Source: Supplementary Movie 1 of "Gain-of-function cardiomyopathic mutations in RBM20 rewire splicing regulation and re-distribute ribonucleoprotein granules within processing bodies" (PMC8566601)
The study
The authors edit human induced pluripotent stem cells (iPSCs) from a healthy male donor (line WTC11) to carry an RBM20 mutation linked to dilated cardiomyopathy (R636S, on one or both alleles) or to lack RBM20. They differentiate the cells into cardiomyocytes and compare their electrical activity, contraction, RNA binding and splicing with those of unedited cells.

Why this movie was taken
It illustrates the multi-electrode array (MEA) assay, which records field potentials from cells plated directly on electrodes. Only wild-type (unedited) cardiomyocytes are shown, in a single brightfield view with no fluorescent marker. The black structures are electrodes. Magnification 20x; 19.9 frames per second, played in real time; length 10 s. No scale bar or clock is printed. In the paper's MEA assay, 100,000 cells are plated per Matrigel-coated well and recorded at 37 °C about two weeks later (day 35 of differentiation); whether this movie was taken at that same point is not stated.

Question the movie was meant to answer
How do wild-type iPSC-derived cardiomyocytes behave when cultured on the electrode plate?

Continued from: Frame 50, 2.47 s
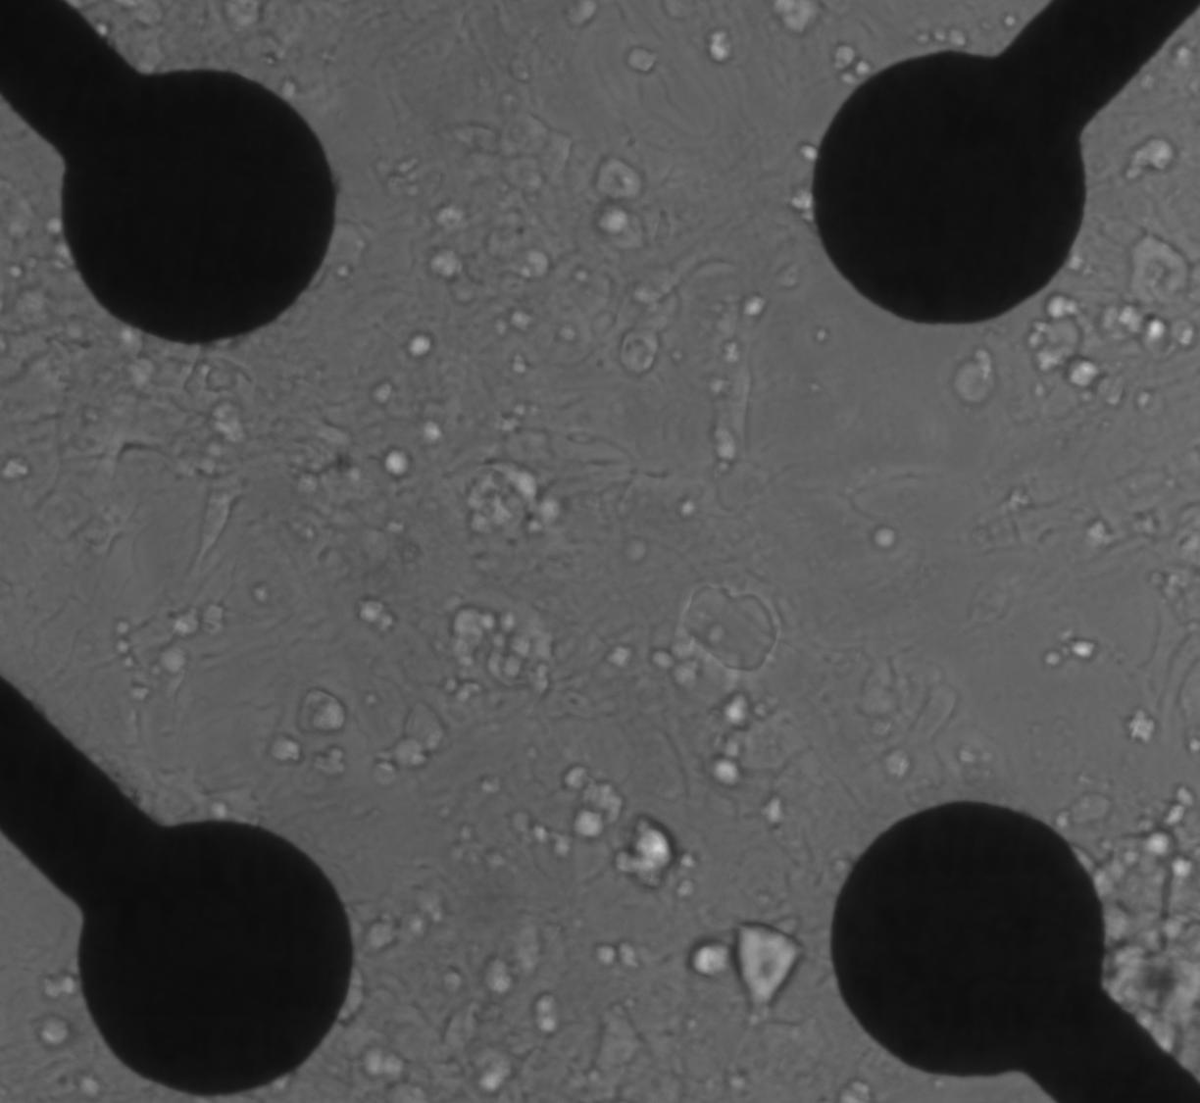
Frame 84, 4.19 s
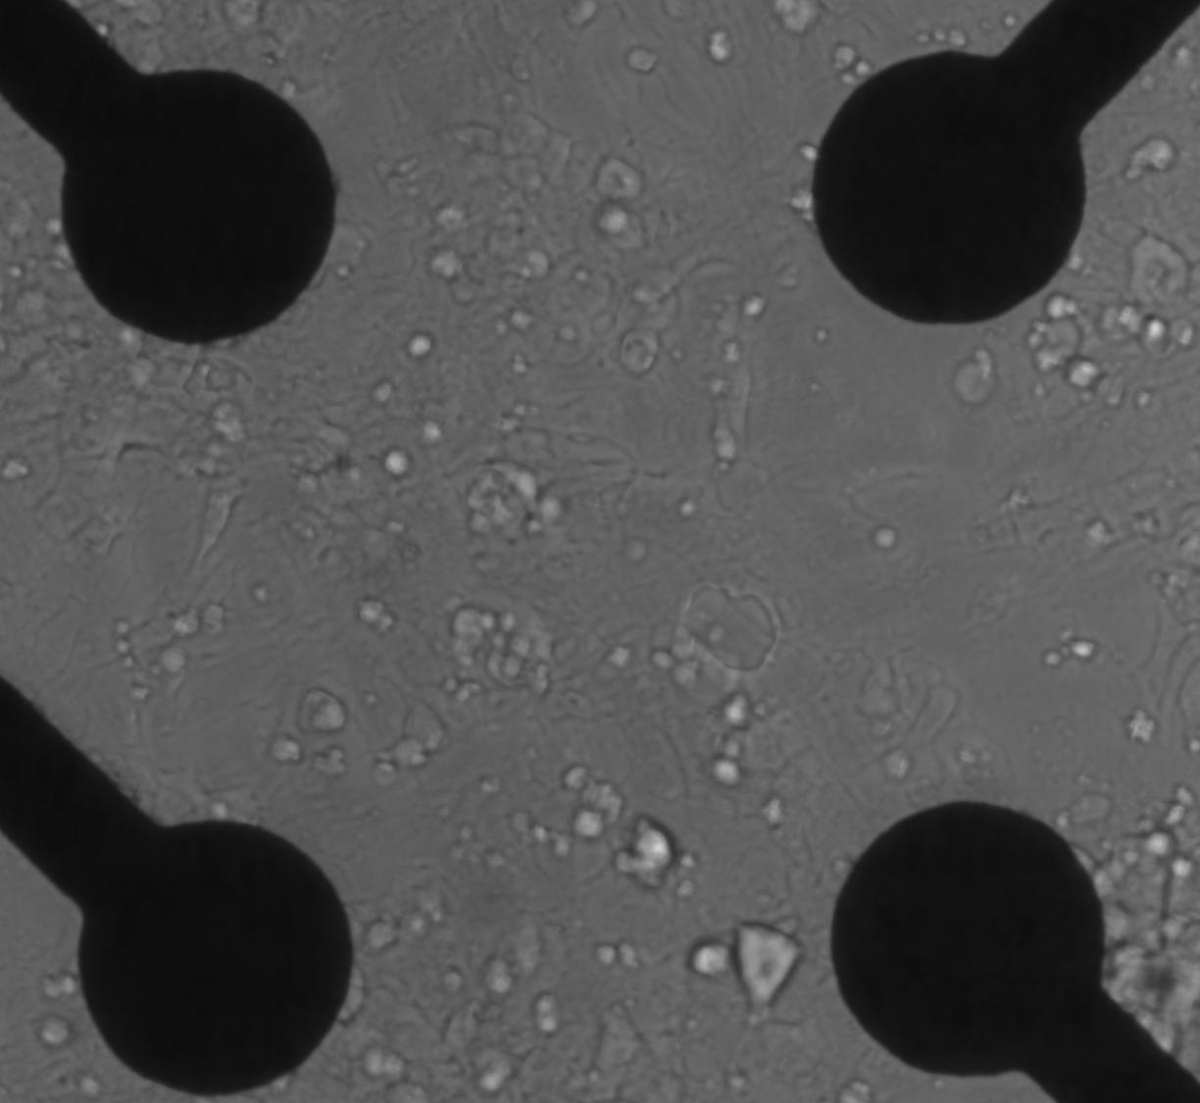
The sheet contracts twice more, starting at about 2.9 and 3.75 s, so beating persists at the same pace with no visible change in the tissue. The first of these beats peaks near 3.15 s and has recoiled by 3.38 s. The cells then lie still until about 3.74 s, are fully displaced at 3.99 s, and by 4.19 s have recoiled most of the way. Bodies beside the scalloped outline again reverse during each beat and end up pulled toward the granular cluster, by the same amount as before, so cell layout and adhesions still set the mechanics.

The onsets remain about 0.85 s apart, near 70 per minute. The pause of roughly a third of a second probably lets L-type channels recover and SERCA refill the sarcoplasmic reticulum. In mice lacking RBM20, CaMKIIδ splicing is altered and cardiomyocytes show more spontaneous calcium release (PMC7495990). These unedited cells show no extra twitch during the observed pauses, but brightfield would miss small calcium leaks.

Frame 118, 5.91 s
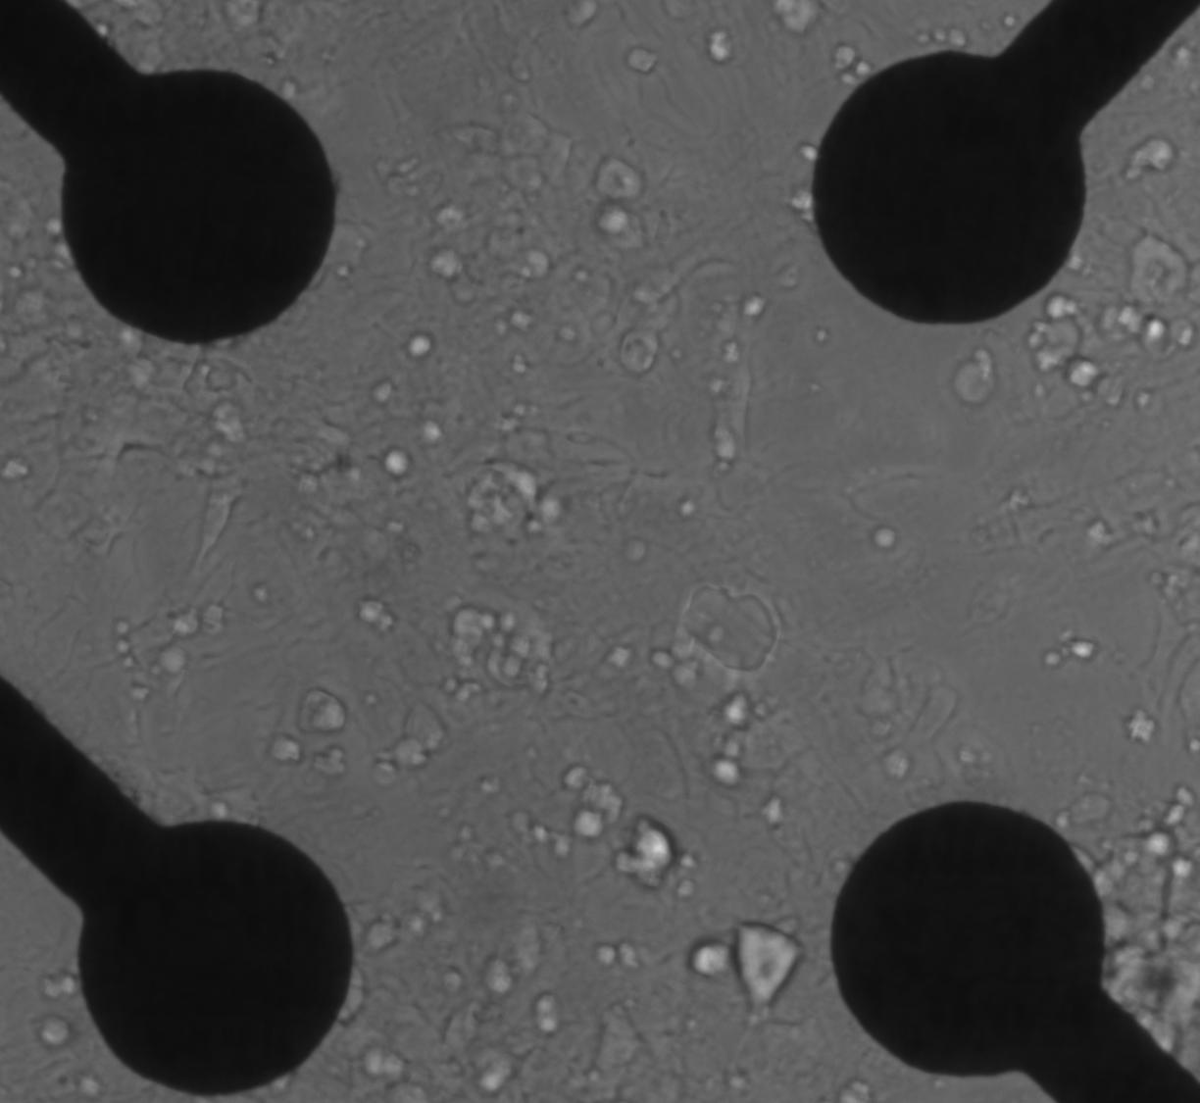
The sheet completes two more contractions, starting at about 4.6 and 5.5 s, and has almost recoiled from the second by 5.91 s. The first peaks near 4.85 s and is over by about 5.10 s; the cells then lie still until about 5.46 s and reach full displacement again near 5.71 s. Attachment and layout show no visible change, and bodies beside the scalloped outline follow the same reversing path, ending toward the granular cluster.

The onsets stay 0.85 to 0.86 s apart, about 70 per minute. Such regularity suggests one dominant pacemaker region captures this area through gap junctions, with each cycle set by slow diastolic depolarization.

Each beat keeps the same peak displacement and lasts about 0.37 s at 40% of that peak, so the sheet's mechanics are stable from beat to beat. That argues against obvious alternation in calcium release or in action potential duration, although adhesion to the plate could hide small changes in force.

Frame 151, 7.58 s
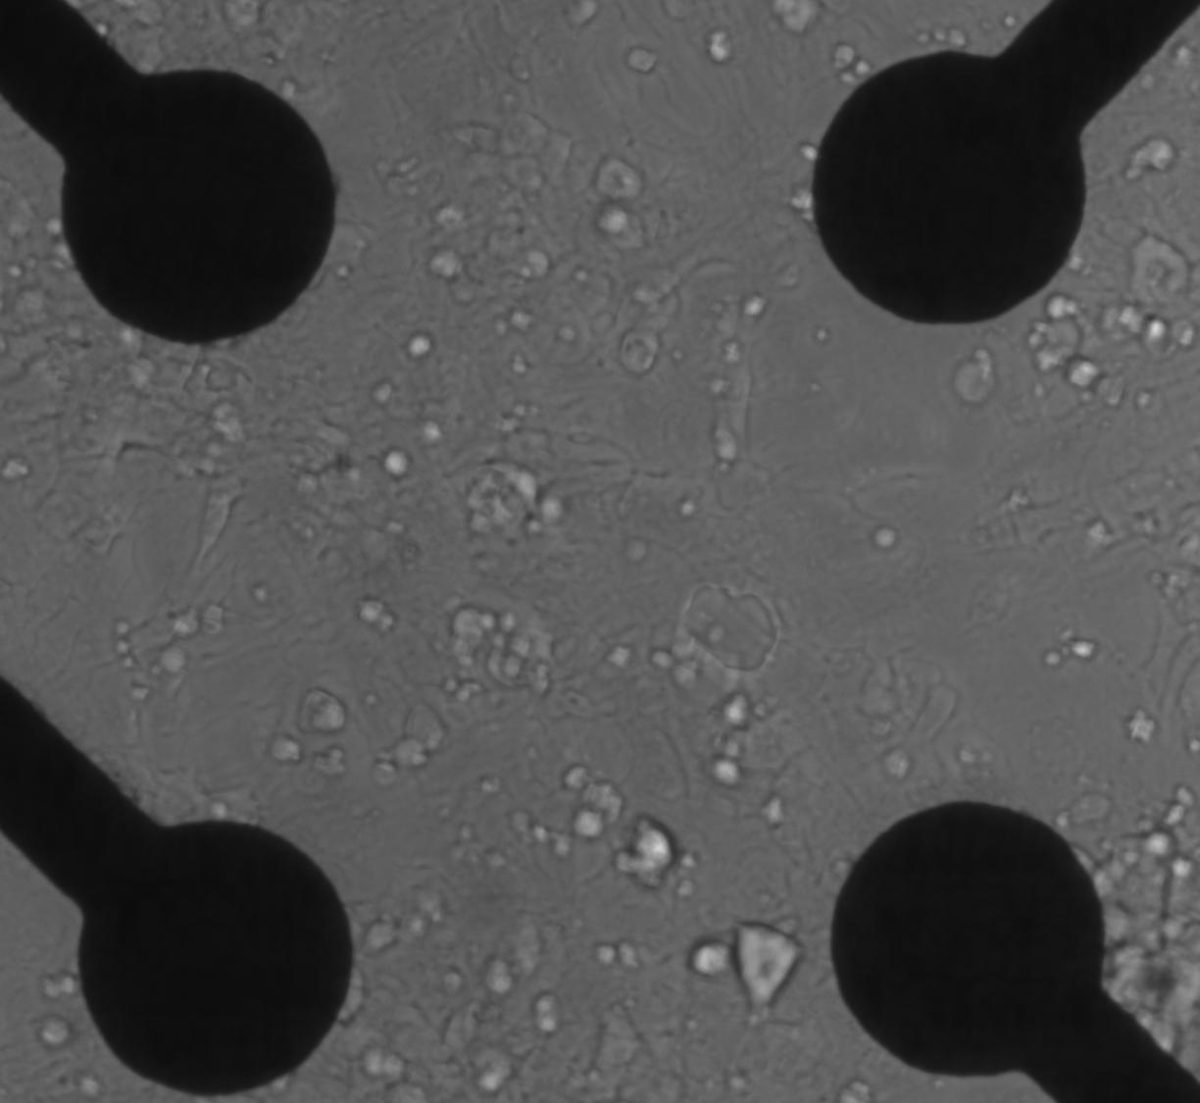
The sheet contracts twice more, starting at about 6.3 and 7.15 s, and has recoiled about two thirds of the way from the second at 7.58 s. The first peaks near 6.57 s and is over by about 6.8 s; after a short rest the next peaks near 7.42 s. Small bodies beside the scalloped outline take the same path as before, ending toward the granular cluster and then sliding back. Attachment and layout look unchanged, so each cycle seems elastic: adhesions hold, and calcium removal releases the crossbridges fully enough to restore diastolic length.

The onsets again follow each other by about 0.85 s. Such steadiness probably reflects a stable pacemaker region, with pumps and exchangers restoring ion gradients and SERCA refilling calcium stores between beats. Each beat leaves only about a third of a second of mechanical rest, so calcium has to be cleared promptly for every beat to start from a relaxed sheet. Field potentials from the electrodes could test whether each contraction follows a single, equally regular electrical event.

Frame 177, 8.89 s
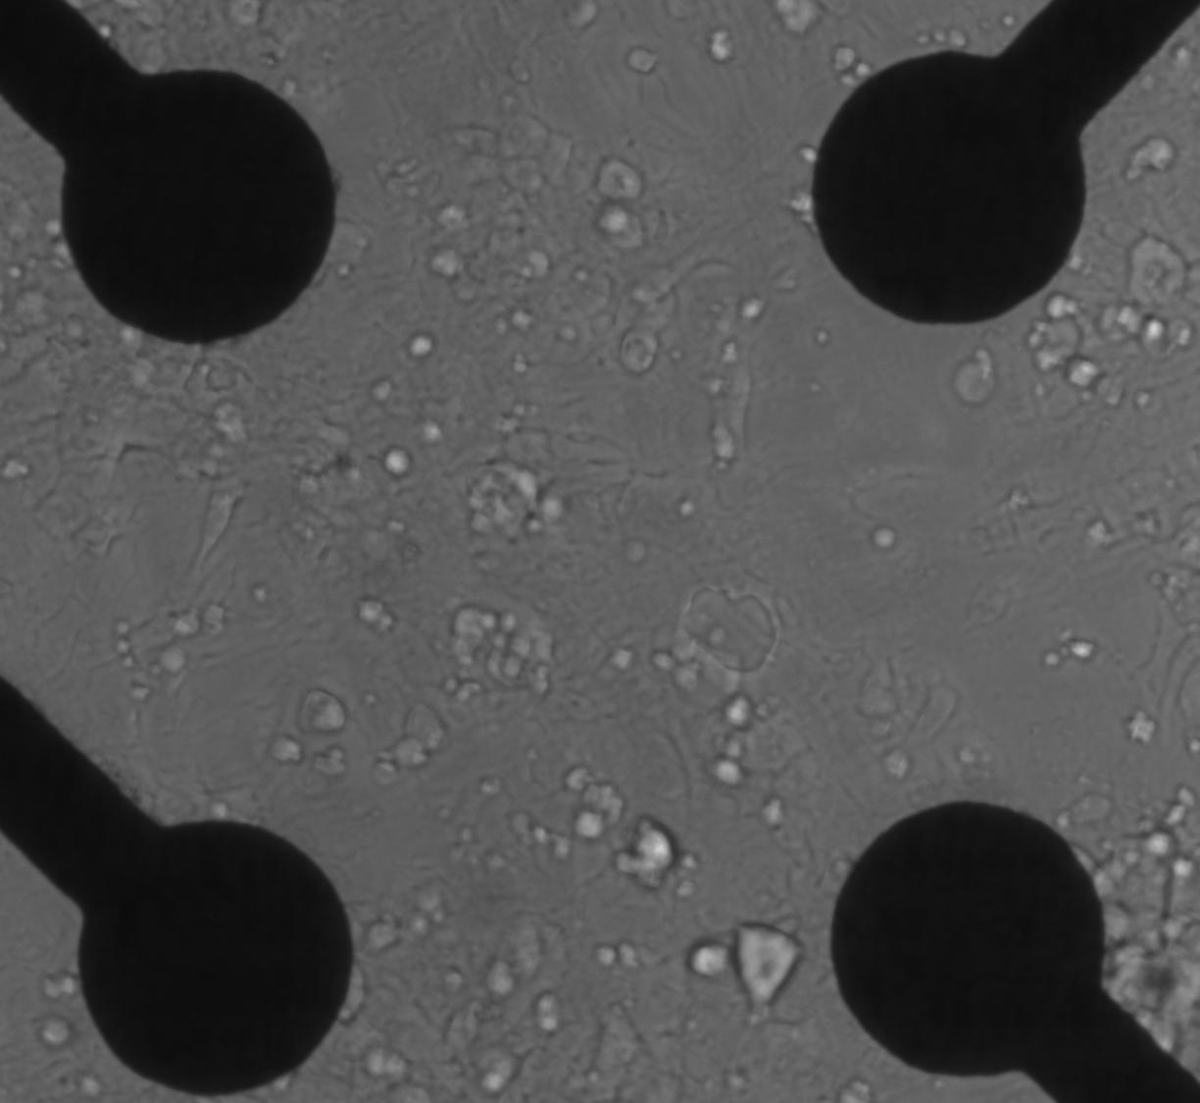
The sheet finishes recoiling, contracts again from about 8.0 s, and is starting the next beat when the interval ends. The contraction peaks at 8.23 to 8.28 s, when bodies beside the scalloped outline are pulled toward the granular cluster and nearby borders are sharpest, and the cells are back at rest by about 8.5 s. At 8.84 to 8.89 s the first step of another beat appears, with those bodies moving toward the electrode beside the triangular cell. Attachment and layout are unchanged.

The onsets are again about 0.85 s apart, so the rhythm holds near 70 per minute with no skipped or extra beat so far. This fits a steady pacemaker.

At that rate the cells have only about a third of a second of mechanical rest. Potassium currents must repolarize the membrane, and SERCA and the sodium-calcium exchanger must clear calcium, fast enough for pacemaker depolarization to restart. Visible recoil between beats suggests that these unedited cells manage this.

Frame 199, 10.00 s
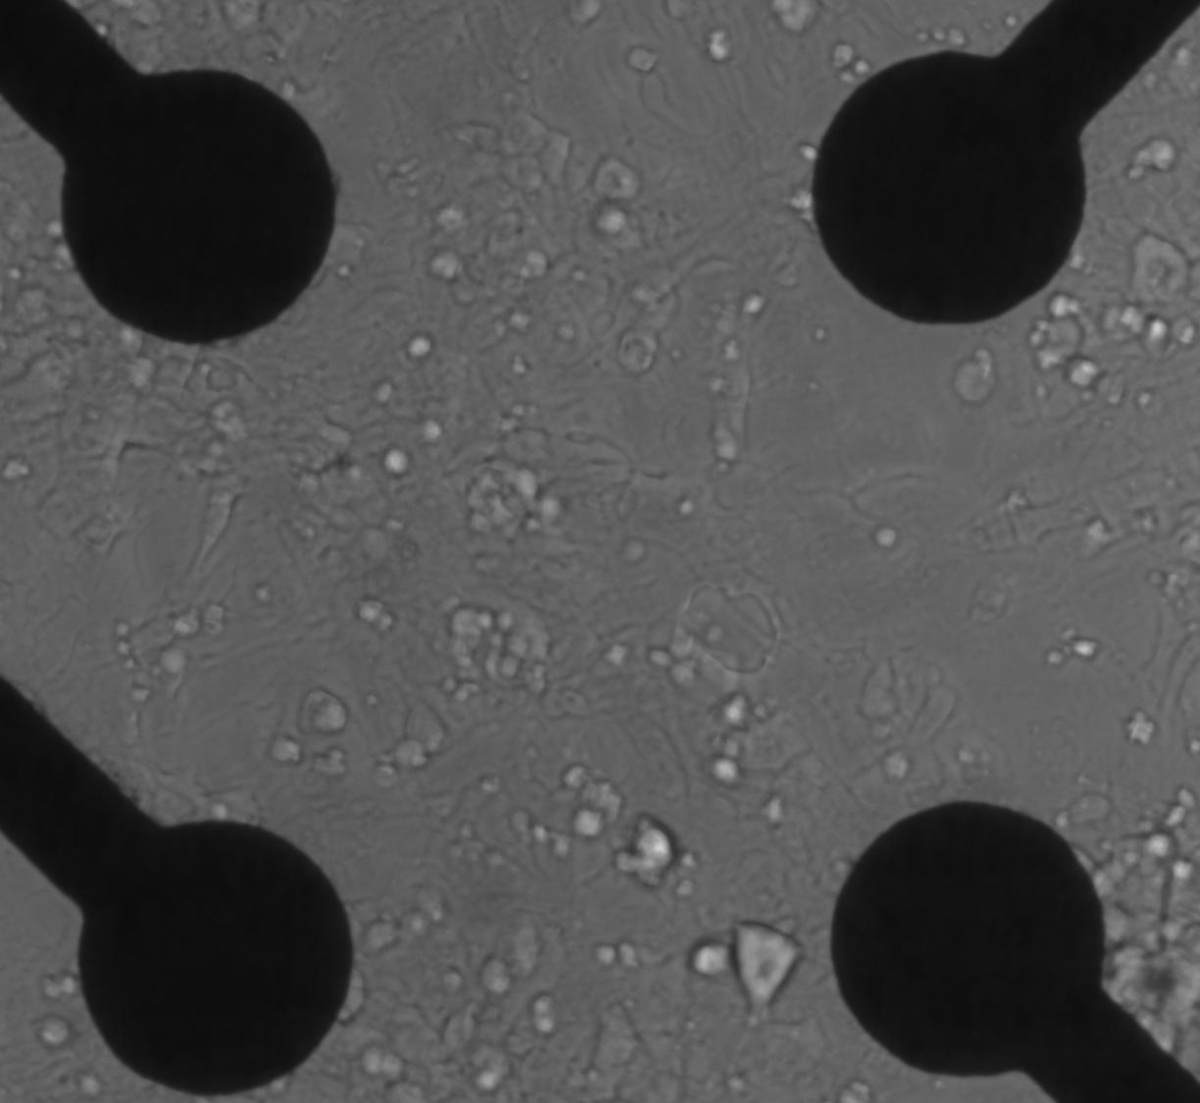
The sheet completes the beat that began near 8.85 s and makes one more, which is just starting to relax as the movie ends. The first peaks at about 9.09 s and has recoiled by 9.34 s. The cells stay still until about 9.65 s, contract from about 9.7 s, reach full displacement at 9.95 s and have begun to recoil at 10.00 s. Bodies beside the scalloped outline are then pulled toward the granular cluster, while those between the right-hand electrodes lie the opposite way and borders are sharp, as in the first beat.

The sheet has made twelve contractions, their onsets 0.84 to 0.86 s apart, or about 70 beats per minute, with the same peak displacement each time. Between beats nearly all tracked landmarks return to where they began. One bright refractile body creeps very slightly, as a loosely attached body nudged by each beat might.

The wild-type cells therefore contract spontaneously, regularly and in a coordinated way here. A stable pacemaker region probably drives them through gap junctions, with calcium removal allowing recoil before each new wave. Only the field potentials could show whether electrical timing is equally regular.

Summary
The wild-type cardiomyocytes form a spread, attached sheet that contracts spontaneously, regularly and in a coordinated way. Motion across the whole field and the kymograph both show twelve contractions, about 0.85 s apart, or roughly 70 per minute, the last just starting to relax at 10.00 s. Intervals vary by only about 0.02 s and peak displacement by a few percent. Each mechanical event lasts about 0.45 s: shortening builds over 0.25 to 0.3 s and recoil takes about 0.2 s, leaving about a third of a second at rest.

During each cycle, pacemaker depolarization probably starts an action potential that spreads through gap junctions. Calcium entry and release then drive crossbridges, and repolarization and calcium removal allow recoil. In the first beat the sheet starts to shorten just after 0.30 s, is most contracted at about 0.6 s and is nearly relaxed by 0.81 s. I saw no detachment or lasting contracture.

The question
On the electrode plate, the wild-type cells stay attached and beat together at a steady rate, with no visible external trigger. The movie answers this clearly for mechanical behaviour in one field over ten seconds. Comparing 0.00 s (relaxed) with 0.61 and 9.95 s (contracted) shows the movement, and the evenly spaced beats show its regularity, with no skipped or extra beat.

It answers only partly for electrical behaviour. Field potentials, conduction and calcium are not shown, and with 50 ms sampling I could not locate where each beat starts. With no mutant cells and one culture of unstated age, the movie cannot show what RBM20 contributes.

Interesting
First, the scalloped outline narrows by about 1% early in each beat, then widens by about 2%, as its edge facing the granular cluster is pulled away from the opposite edge. It may be a gap or a weakly contractile cell stretched by neighbours. I am confident of the change, which recurs in every beat, but not of its cause. Membrane and troponin T staining after traction-force imaging would distinguish these.

Second, bodies beside the outline reverse direction within every beat: first toward the electrode beside the triangular cell, then further, toward the granular cluster. At the peak the tissue converges on a zone between that cluster and the left-hand electrodes, while many bodies near the right-hand electrodes move away from the centre. Local contractile centres may develop tension at different rates and pull on weaker tissue between them; in similar sheets contraction starts at several sites although excitation crosses as one wave (PMC7511828). I am sure of the motion, less of the cause. Displacement mapping with calcium imaging, followed by α-actinin staining, could relate it to calcium timing and sarcomere alignment.

Third, thin borders across the centre and beside the outline gain contrast in every beat. The electrode edges stay equally sharp, which argues against a change of focus and for thickening or folding of very flat cells. Confidence is moderate. Confocal imaging of membrane dye, with and without the myosin inhibitor blebbistatin, would test it.

